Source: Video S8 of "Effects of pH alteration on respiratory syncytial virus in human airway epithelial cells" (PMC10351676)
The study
The authors grow primary human airway epithelial cells from healthy, nonsmoking donors, submerged or at air–liquid interface, infect them with GFP-labelled respiratory syncytial virus, and test what Optate, an inhaled alkaline glycine buffer (120 mM, target pH 9.8), does to infection. PBS is the control.

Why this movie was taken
It is the last of eight clips of ciliary motion, one before Optate and the others labelled 30 min, 1, 2, 3, 4, 6 and 8 h with Optate. This is the 8 h clip. It is a single greyscale view that appears to be transmitted light, with no fluorescent marker apparent; the shown frames look like a camera recording of a microscope screen labelled EVOS M5000, so screen lines, glare or camera shake may be present. The paper does not state the culture format (probably air–liquid interface), donor, infection status, dosing, frame interval or scale for this clip. No clock or scale bar is visible in the frames shown.

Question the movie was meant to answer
Is there ciliary motion in the cells at the 8 h Optate time point, and if so, where in the field and what does it look like?

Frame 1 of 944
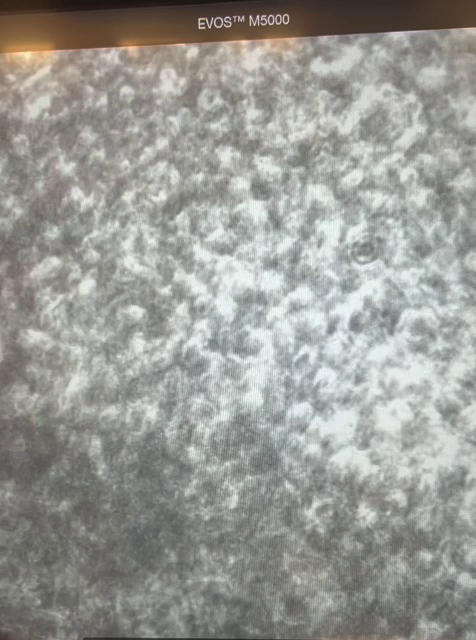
This is a sheet of primary human airway epithelium, probably grown at an air–liquid interface. In such cultures, multiciliated cells share the surface with mucus-secreting cells, above basal progenitors. Each multiciliated cell carries a few hundred cilia. Axonemal dyneins burn ATP to slide the microtubule doublets and bend each cilium, typically around ten beats per second when warm, and neighbouring cilia coordinate to push mucus along. Beating depends on pH: in other airway preparations, mild alkalinization of the cell interior speeds it and acidification slows it, while a strongly alkaline load could injure cells. After 8 h with Optate, persistent beating would argue that the ciliary motor and its energy supply still work here, though it would not by itself show normal frequency or transport.

The epithelium now looks confluent: closely packed, rounded, refractile profiles, probably cell apices, fill the field, with no obvious bare gaps or widespread detachment. The contrast is refractive, so it cannot separate ciliated from secretory cells, and individual cilia are not resolved. One ringed, round body stands out from the sheet, probably a shed cell, droplet or debris at another focal depth. A still cannot reveal beating; that would appear as rapid, local flicker at fixed cell positions, distinct from whole-field shake or screen lines.

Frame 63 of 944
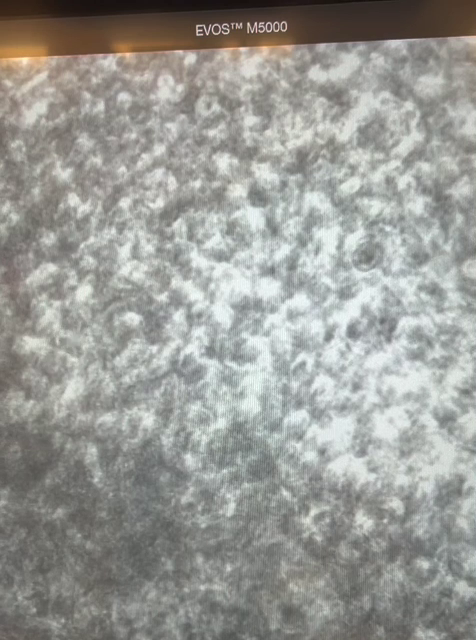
Multiciliated cells are most likely beating in two small patches of this sheet. One patch lies across the sheet from the ringed body, is between one and two of that body's widths across, and brightens and dims about once every nine frames. The other lies beside the ringed body and cycles about every four to five frames. The rest of the sheet lacks these rhythms, so camera shake or screen refresh, which would affect all cells alike, cannot explain them. Some axonemal dyneins therefore still appear to work after 8 h with Optate, although single cilia are not resolved and faster beats could look slowed at this sampling.

A loose, lumpy clump, probably mucus with debris or shed cells, starts close to the first patch. It slides nearly half a ringed-body width toward the ringed body's side of the field, and a smaller dark particle moves slightly further the same way. The ringed body, probably a loose cell or droplet, only changes its rings and jitters. The cells below keep their neighbours, and none detaches.

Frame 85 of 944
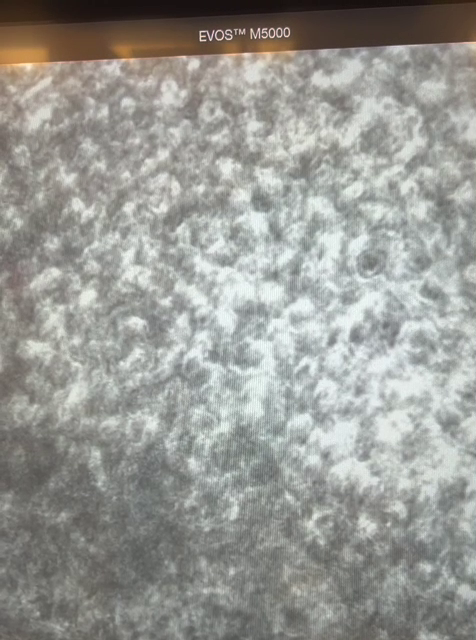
The two ciliated patches keep flickering: across the sheet from the ringed body the change between sampled frames is about five times that of quiet cells, and beside the body about three to four times. Over this short interval the first patch probably completes two or three cycles, so beating at 8 h with Optate looks sustained, not a single twitch.

The loose clump creeps on in the same direction by a small fraction of a ringed-body width, and the smaller dark particle moves roughly a third of a width. Two separate objects drifting the same way over fixed cells suggest a common moving layer of fluid or mucus, but not what drives it.

The ringed body keeps rearranging its dark centre and bright arc, and shifts by only about an eighth of its width. It is probably held by mucus or a remaining attachment while being jostled. Neighbouring cell profiles keep their shape and contrast, which argues against a focus change of the whole sheet, and no cell rounds up or sheds.

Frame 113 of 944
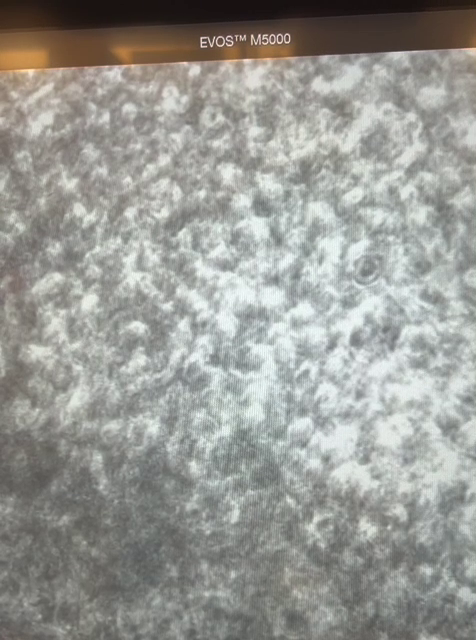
Cilia in the patch across the sheet from the ringed body appear to beat on steadily, flickering about six times more than quiet cells, and the patch beside the ringed body stays active too. At 8 h with Optate, force generation persists in these cells.

The lumpy clump advances by roughly a third of a ringed-body width over the stationary sheet, with a tail of smaller lumps strung out behind its dark leading end. The smaller dark particle also keeps travelling. That is surface material being carried, by cilia, by bulk fluid movement or by both.

The ringed body tilts: its round dark centre becomes oval and slanted, with a sharper double rim on one side. It also slides by nearly a fifth of its width, far less than a freely carried particle would. Uneven pushes on a loosely held cell or droplet would fit, although a change in its height could produce similar rings. The cells around it keep their arrangement, and none sheds.

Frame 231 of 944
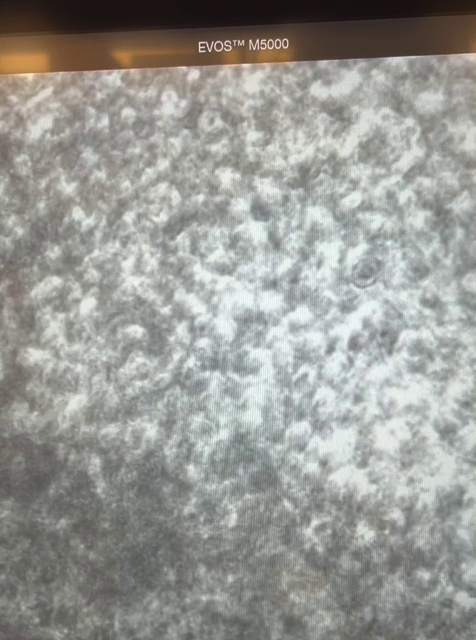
The surface layer is moving steadily over a fixed epithelium. The lumpy clump glides well over one ringed-body width toward the ringed body's side, leaving the beating patch near which it started, and draws out into a chain of lumps. The smaller dark particle, well separated from it, travels about one width in the same general direction. Mucus carrying debris or shed cells would look like this. In other human bronchial cultures, beating cilia carry cell fragments embedded in mucus (PMC5799192), but passive flow could carry them as well.

The patch across the sheet keeps pulsing about every eight to nine frames, and the patch beside the ringed body about every four. Their steadiness and different rates fit separate groups of beating cilia, so ciliary activity persists at 8 h with Optate.

The ringed body does not join the travel. Its rim closes, opens around a slanted dark centre and closes again beside the same neighbours, so it is probably tethered and rocked. The cells keep their outlines and none sheds.

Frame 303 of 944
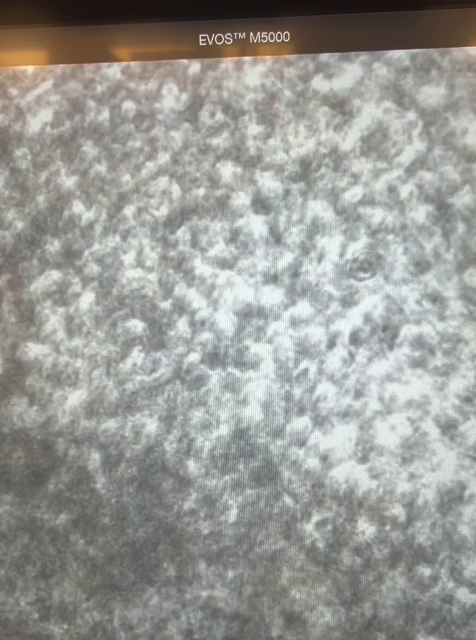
The carried material pauses and briefly backs up. Both the lumpy clump and the smaller dark particle advance until about frame 270, then slip back together by around a third of a ringed-body width, ending close to where they began. Airway cilia do not normally reverse their stroke, and the patch across the sheet keeps its rhythm, about one cycle every nine frames, throughout. The reversal therefore more likely comes from recoil of stretched mucus or a shift in the overlying fluid than from any change in beating.

The ringed body is disturbed in place. Its concentric rings and slanted centre give way to a broader, less symmetrical pattern with a stronger rim along one side, and it shifts by only a small fraction of its width. Mucus or adhesion probably still restrains it.

The patch beside the ringed body also stays rhythmic, so cilia in at least two places appear to work at 8 h with Optate. The surrounding hollows and bright profiles keep their neighbours, with no visible shedding or gap opening.

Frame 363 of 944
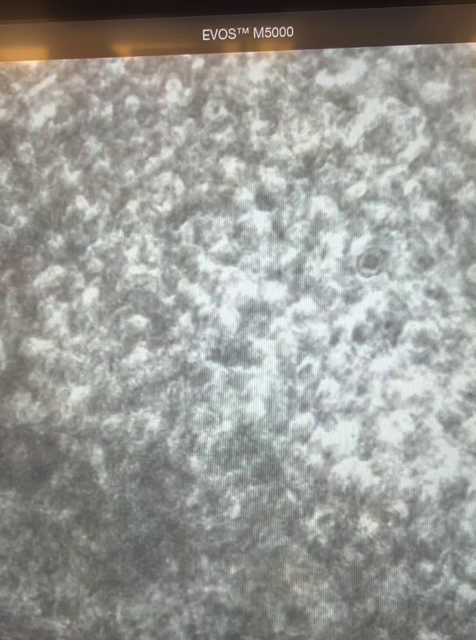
The surface material resumes its forward drift: the lumpy clump gains roughly half a ringed-body width and the smaller dark particle about a third. Cilia beneath need not be driving it directly, since most of the sheet along the route shows no detectable rhythm. Drag through a connected mucus layer or bulk flow could move it.

The patch across the sheet still pulses about once every nine frames and the patch beside the ringed body about every four, so the beating that I infer there persists at 8 h with Optate.

The ringed body settles into a new pose. Its flattened stack of arcs becomes a rounder ring with a dark, angular centre about midway, and it shifts sideways by roughly an eighth of its width, then stays. A loosely held cell or droplet that rolls or changes height and is caught again would look like this. The surrounding profiles keep their outlines and neighbours, with no visible shedding.

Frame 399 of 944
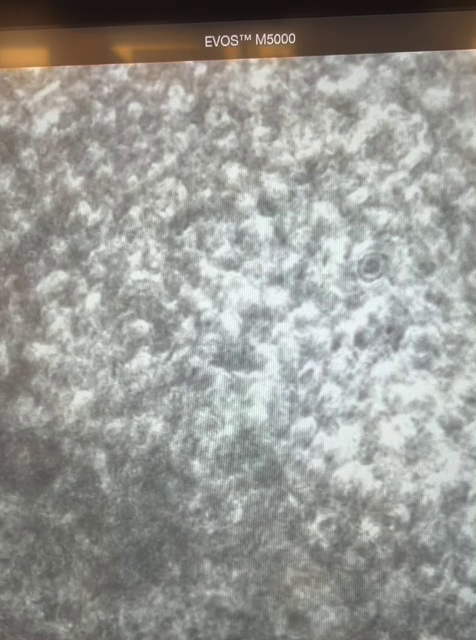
The drifting surface material almost stalls: the lumpy clump and the smaller dark particle each move by less than about a tenth of a ringed-body width. Beating does not stop with it. The patch across the sheet keeps pulsing about every nine frames, with no marked drop in strength, and the patch beside the ringed body still flickers. Transport and local beating are therefore poorly linked here, probably because these few patches are too sparse to set the motion of the layer by themselves, or because the layer is held elsewhere.

The ringed body stays at the site it reached earlier while changing pose. Its angular dark centre and uneven rim become a rounder centre inside nearly complete concentric rings, probably because it levelled or changed height. Mucus or adhesion could be holding it.

The dark hollows and bright profiles of the sheet keep their shapes and neighbours, with no visible shedding 8 h into Optate.

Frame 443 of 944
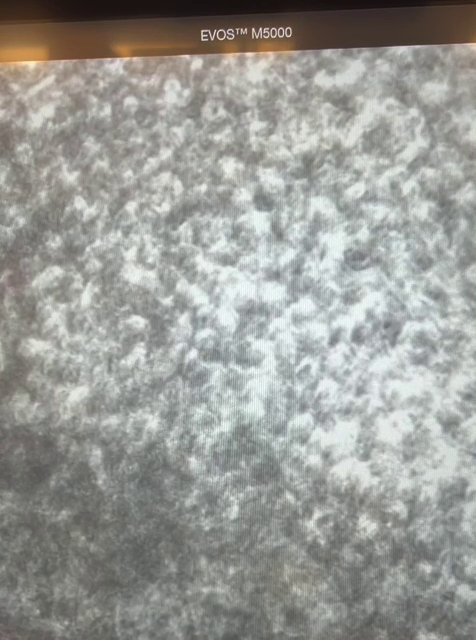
The loose surface material now reverses together. The lumpy clump slides back by about one ringed-body width, the smaller dark particle by slightly more, and the ringed body moves about a third of its width toward the same side. Another small dark particle beside the ringed body also darts in that direction. The cells underneath stay fixed, so this is motion of the overlying layer, not of the culture or camera.

Movement shared by widely separated objects suggests flow or recoil of connected mucus. The patch across the sheet keeps beating at about one cycle every nine frames during the reversal, so neither loss nor reversal of its beating is the likely cause.

The ringed body stays round at first, then flattens into a slanted oval and loses its concentric rings, ending as a dim, dark patch. A tethered cell or droplet tipping and changing height as the layer pulls on it would look like this. No cell visibly sheds, and local ciliary beating at 8 h with Optate continues.

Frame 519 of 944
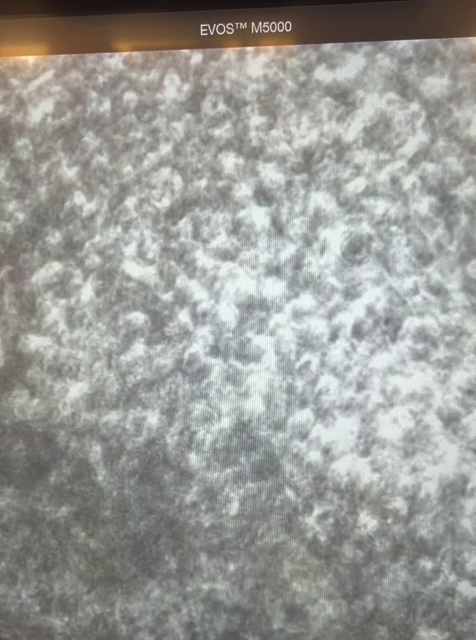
The shared backward movement runs down. The lumpy clump slips back by another half to two-thirds of a ringed-body width and then stops. The smaller dark particle also retreats, then begins to edge forward again before the end. The clump has swung from lying along its path to lying aslant, which would fit a deformable strand of mucus with debris.

The ringed body shifts early by roughly a quarter of its width the same way, then holds. Its dim, flattened form opens into a rounder body with concentric rings, slants briefly and rounds up again. A cell or droplet tipping on an elastic link would fit, with the overlying layer supplying the pull.

The patch across the sheet keeps pulsing about every eight to nine frames, and the patch beside the ringed body about every four. Cilia in these places therefore continue to beat at 8 h with Optate, while the layer above changes direction independently. The sheet keeps its hollows and bright profiles, with no visible shedding.

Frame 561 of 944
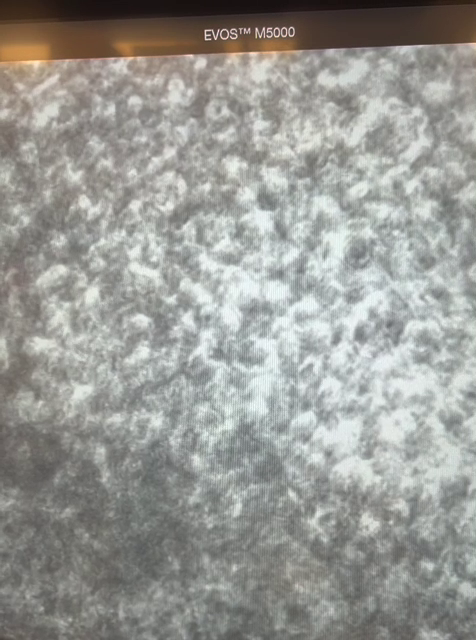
The overlying layer rests before it moves again: the lumpy clump hardly advances, while the smaller dark particle edges forward by about a quarter of a ringed-body width. The ringed body stays at its displaced site. Its concentric rings blur into a darker, slanted patch, partly return, then end as a dim, mottled round form, as a loosely held cell or droplet would when tipping or bobbing.

Beating continues through this quiet spell. The patch across the sheet still pulses about every eight to nine frames, and a spot in the patch beside the ringed body flickers about every four. Because the local rhythm persists while net transport is close to zero, cilia in these patches are probably too few, or too weakly coupled to the mucus, to carry this clump steadily.

The surrounding cells show no detectable rhythm, but shallow focus or fine beating below the contrast of this recording could hide more active cells. No cell visibly sheds 8 h into Optate.

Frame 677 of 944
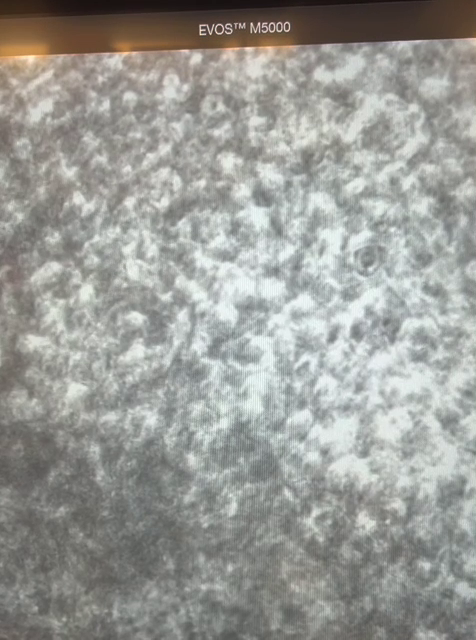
The surface layer sets off forward again, taking several loose objects with it. The lumpy clump glides about one and a half ringed-body widths over fixed cells, and the smaller dark particle also travels more than one width in the same general direction. In the second half the ringed body moves about half its width in this direction and regains sharp concentric rings. Their common movement favours flow of fluid or mucus over separate events in cells. The clump's crossing also changes the fine strand-like texture in the middle of the sheet.

The patch across the sheet keeps a clear rhythm, about one cycle every eight to nine frames, as does the patch beside the ringed body at about every four. Not far from the first patch, a third site swings strongly but irregularly over tens of frames; it is more likely debris or mucus being rocked than a clean ciliary beat.

Cilia can contribute to this transport, but the steady beat does not explain why the layer started now. No cell visibly sheds at 8 h with Optate.

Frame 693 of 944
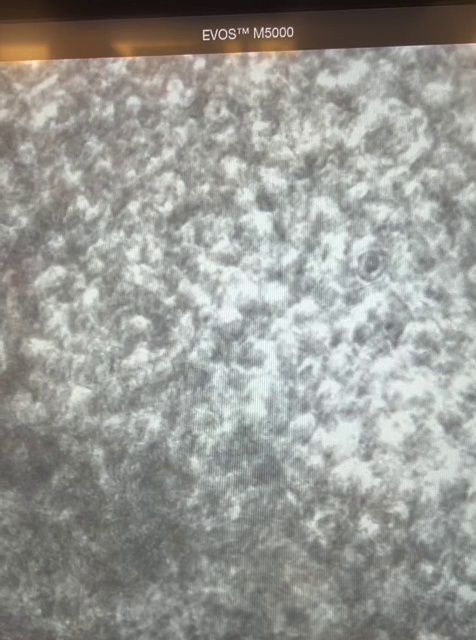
Part of the lumpy clump is passing over the middle of the epithelium, so the surface there changes while the cells below stay fixed. A dark elongated strand fades and fine slanted streaks become mottled as the clump slides on by a small fraction of a ringed-body width. The smaller dark particle edges forward too. Mucus with debris moving across is therefore a better explanation than cilia at that spot.

Activity assigned to cilia lies elsewhere: the patches across the sheet from the ringed body and beside it still flicker several times more than quiet cells, although this short interval holds only about two cycles of the slower patch.

The ringed body travels little, by about a tenth of its width at most. Its rings blur and return as a rounder, nearly complete set, consistent with a loosely held cell or droplet bobbing or tilting. No cell visibly sheds.

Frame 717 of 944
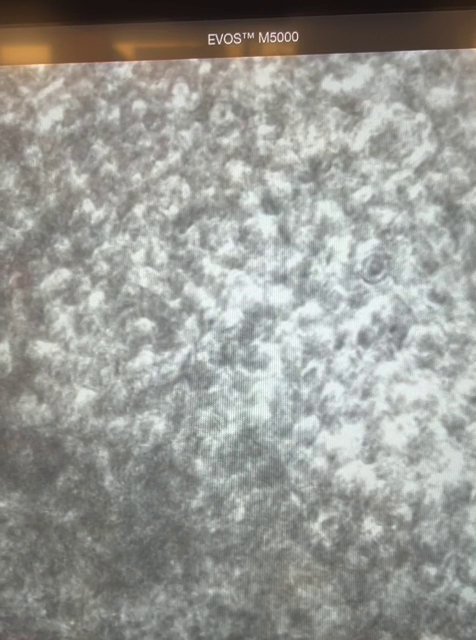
The leading end of the lumpy clump arrives beside the cluster of bright profiles near the middle of the sheet, which makes the surface there look darker and more mottled. It advances by roughly a fifth of a ringed-body width while the cells below hold their places, so this is material carried across the epithelium, not a change in those cells. The smaller dark particle continues the same way.

The patches across the sheet and beside the ringed body remain active, flickering about five times more than quiet cells. Local beating and slow transport of surface material are thus seen together at 8 h with Optate, though fluid moving for other reasons could still drive the clump.

The ringed body tips in place: its nearly complete rings become a slanted oval with stacked arcs along one side, and that tilt largely persists. It shifts by less than about a tenth of its width, as expected for a cell or droplet held by mucus or adhesion. No cell visibly sheds.

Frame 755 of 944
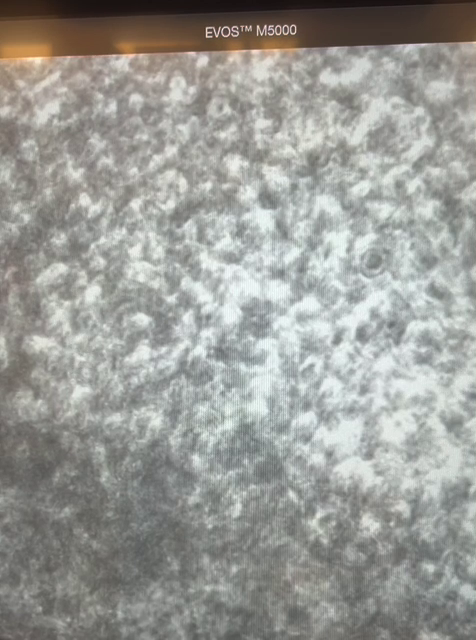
The lumpy clump keeps gliding forward over a still epithelium, gaining about two-thirds of a ringed-body width, and the smaller dark particle gains about a third in the same general direction. The dark hollow beside the bright cluster varies between grainy and smooth because this material is crossing it, while its borders and neighbours stay put. Mucus with debris moving as one deformable piece would fit.

Cilia in the patch across the sheet still pulse about once every eight frames. The patch beside the ringed body flickers less clearly than before, perhaps because a dark particle settles over it. Ciliary activity at 8 h with Optate is thus still present, at least in the first patch.

The ringed body rights itself in place. Its slanted arcs lose definition, then reopen into a rounder, nearly closed ring with a dark centre, beside the same neighbours. A loosely held cell or droplet tipping back against its attachment would look like this. No cell visibly sheds.

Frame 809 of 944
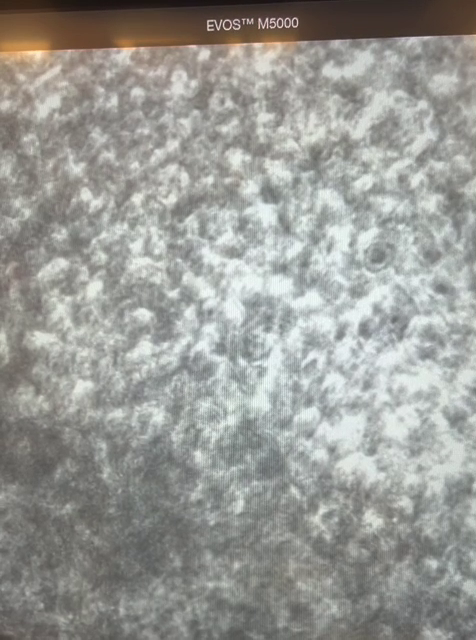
The lumpy clump crosses the middle of the epithelium beside the bright cluster, moving nearly one ringed-body width further toward the ringed body's side. Its dark leading end, lumps and thin bright edges break up the look of two dark hollows below, while the cells there hold their places. The changing texture is therefore carried mucus or debris, not a fixed ciliated site stirring in place. The smaller dark particle moves on as well, by over half a width.

The patch across the sheet continues to pulse about every eight frames, and the outer part of the patch beside the ringed body about every four. The steady forward travel fits a mucus layer pushed by cilia, but so would bulk fluid flow.

The ringed body stays beside the same neighbours. Its rings sharpen, then finish dimmer around a broad dark centre, fitting a held cell or droplet that bobs or tips. No cell visibly sheds 8 h into Optate.

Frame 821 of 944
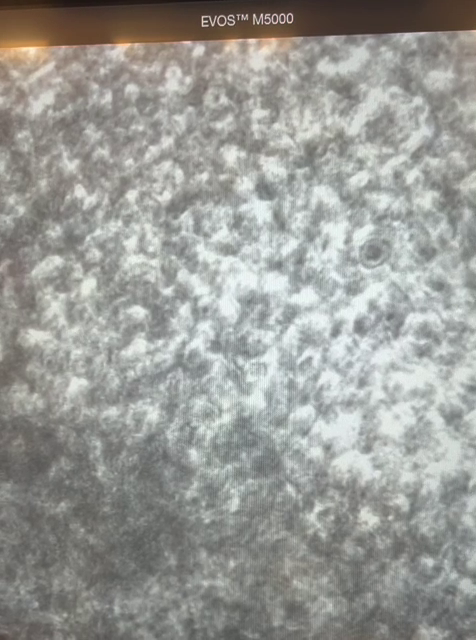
The lumpy clump slides a little further across the middle of the epithelium, by roughly a sixth of a ringed-body width. The thin bright strand beside the hollows breaks into a compact bright spot flanked by a dark streak because the clump's edges are moving over fixed cells. A one-way slide of mucus or debris explains this better than cilia beating at that spot.

The patches across the sheet and beside the ringed body still flicker about four to six times more than quiet cells. This interval is short, with fewer than two cycles of the slower patch, so it adds little about rate at 8 h with Optate.

The ringed body stays beside the same neighbours, while its slanted, dim centre becomes rounder inside sharper rings, another tip or bob of a loosely held cell or droplet. The surrounding sheet holds its shapes, and no cell visibly sheds.

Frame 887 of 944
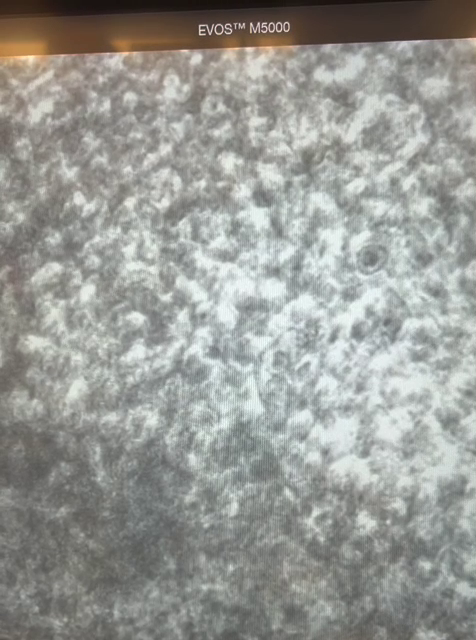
Beating becomes easiest to see beside the ringed body, because a small dark particle has slid away from that body into the active patch there. From about frame 830 it jerks back and forth between nearly every sampled frame while drifting on. The change there is about ten times that in quiet cells. A particle whipped by beating cilia fits this well, though single cilia remain unresolved and such rapid switching is too close to the sampling limit for a reliable rate.

The patch across the sheet still pulses about every eight frames. Together they make working cilia at 8 h with Optate well supported in these places.

The lumpy clump glides about one ringed-body width further, leaving the middle of the sheet. The strands, curved edges and dark grainy lumps there belong to this passing mucus or debris. The smaller dark particle moves on too, while the ringed body only tips into a slanted oval beside the same neighbours. Surface material is therefore transported over fixed cells, and no cell visibly sheds.

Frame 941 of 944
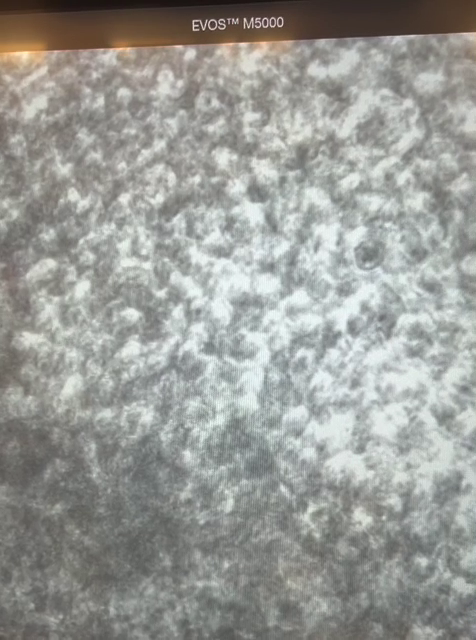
Cilia appear to beat locally to the end of the clip. The patch across the sheet from the ringed body pulses about every eight frames. Beside the ringed body, the small dark particle still jerks rapidly in the active patch; it moves further from the ringed body, then back toward it by about two-thirds of that body's width, without escaping.

The lumpy clump keeps moving, by nearly one ringed-body width, and its path turns. Its strands and dark lumps leave the area near the middle, so the surface there looks diffuse and is then restored. Over the clip it has crossed about seven ringed-body widths net, despite one large reversal, so surface material was transported. Cilia may contribute, but the reversal points to fluid movement or mucus recoil as well.

The ringed body tips into slanted arcs, then rights itself around a broad dark centre with a strong lower rim, still beside its neighbours and probably tethered. The sheet shows no visible shedding, and most cells show no detectable rhythm 8 h into Optate.

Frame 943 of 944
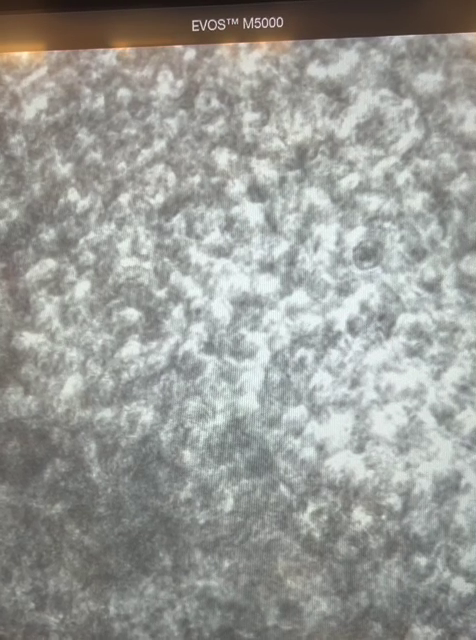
The epithelium does not visibly change over these last two frames. Its hollows and bright profiles keep their places, and no cell sheds. The ringed body stays beside the same neighbours. Its rim looks slightly rounder and a pale spot sits low in its dark centre, probably another small tilt or bob, but a difference this slight could also come from focus or screen lines. The lumpy clump of mucus or debris has no visible travel over so short a gap.

Two frames are only about a quarter of a cycle at the patch across the sheet, so a pair of frames cannot show its rhythm and does not mean that beating has stopped. My reading at 8 h with Optate stands: the sheet is intact, cilia most likely beat in a few patches, and surface material is carried over them. Individual cilia and a true beat frequency are not resolved.

